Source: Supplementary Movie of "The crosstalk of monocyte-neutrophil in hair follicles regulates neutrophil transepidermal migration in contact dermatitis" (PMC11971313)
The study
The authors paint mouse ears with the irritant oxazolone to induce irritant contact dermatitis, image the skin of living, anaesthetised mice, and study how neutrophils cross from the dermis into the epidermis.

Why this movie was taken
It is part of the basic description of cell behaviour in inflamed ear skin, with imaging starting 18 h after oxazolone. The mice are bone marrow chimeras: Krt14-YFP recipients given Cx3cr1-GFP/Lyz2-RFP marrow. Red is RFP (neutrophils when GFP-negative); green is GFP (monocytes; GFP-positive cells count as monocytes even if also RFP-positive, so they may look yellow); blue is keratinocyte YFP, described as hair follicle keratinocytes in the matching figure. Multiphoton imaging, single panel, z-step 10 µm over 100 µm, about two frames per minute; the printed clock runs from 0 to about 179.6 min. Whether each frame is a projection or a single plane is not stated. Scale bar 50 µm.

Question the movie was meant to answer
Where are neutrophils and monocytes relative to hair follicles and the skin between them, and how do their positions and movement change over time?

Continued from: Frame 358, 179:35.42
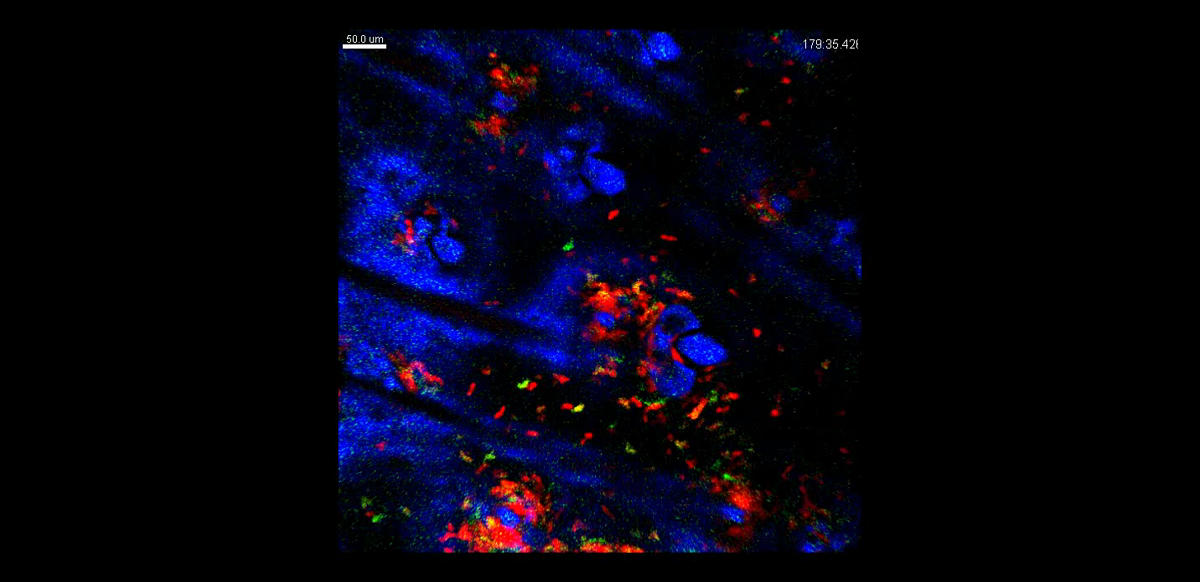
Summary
Neutrophils in this irritated skin form mobile dermal traffic around follicle-associated hubs that grow for three hours. At 0 min, RFP-positive, GFP-negative cells already crowd some follicles. Allowing for overall brightness, the central hub then grows about threefold, mostly by about 105 min, while RFP cover of the bottom follicle's original outline rises from 1% at the start to 17% at 51 min, 30% at about 110-125 min and 52% at 172 min. The upper-left hub grows mainly after 53 min and the lower-right one mainly after 133 min. Free neutrophils stay near 40 per frame, so accumulation is local. RFP, GFP and YFP signals brighten together at 8-15, 45, 99 and 137 min, so cells that seem to appear at those moments may only have been revealed.

Free neutrophils typically cover about 4 µm in a minute, the fastest tenth over 10 µm; monocytes cover about 2 µm, the fastest tenth over 5 µm, with long pauses. Below the three-lobed follicle, neutrophils clump at about 72-87 min, loosen by 98 min and repeatedly regroup, whereas the upper follicle holds two only briefly (170-174 min). Probably local attractants, matrix paths and adhesion combine, but the movie shows none of these directly.

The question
The movie answers this partly. Neutrophils occupy both the dermis and follicle borders, but accumulate selectively: the central, bottom, upper-left and lower-right follicles gain cells, while the upper follicle stays almost bare (RFP over at most about 1% of its lobes). Interfollicular neutrophils keep crawling and exchanging neighbours. Monocytes are fewer, lie mainly between follicles or at hub edges, and are generally slower. In the growing hubs, RFP-positive cells fill the gap between a round keratinocyte core and an outer keratinocyte wall, which fits neutrophils inside the follicle unit, but without depth information it does not prove epidermal entry. Interfollicular epidermis is not clearly identifiable, so the two entry routes cannot be compared.

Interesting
1. Neutrophils fill the space around small round keratinocyte cores, while the large bright ovals stay largely bare. At the bottom follicle the YFP-positive area falls by about a third as RFP fills in, but bare lobes and ovals change little. The space could be sebaceous gland, whose outer layer expresses basal keratins around lipid-filled cells (PMC6538623), and neutrophils may displace or mask keratinocytes there. Confidence: high for the pattern, low for the compartment and cause. Test: depth-resolved imaging with follicle-compartment, sebaceous-gland and basement-membrane markers, plus chemokine staining.

2. An RFP-positive body stays in the three-lobed follicle's cleft for three hours within a few micrometres, lengthening and shortening. It could be a sessile GFP-low macrophage or a trapped neutrophil. Confidence: high that it stays, low on identity. Test: Ly6G and F4/80 labelling, or photoconversion and tracking.

3. Monocytes appear beside neutrophil groups after these form (72 and 133 min), while neutrophils repeatedly pass one double-positive monocyte that stays within about 25 µm from 17 min to the end. Neutrophils may attract monocytes, or both may follow shared cues. Confidence: low to moderate, with few events. Test: track contacts against randomised positions, then deplete neutrophils or block LTB4 receptors.

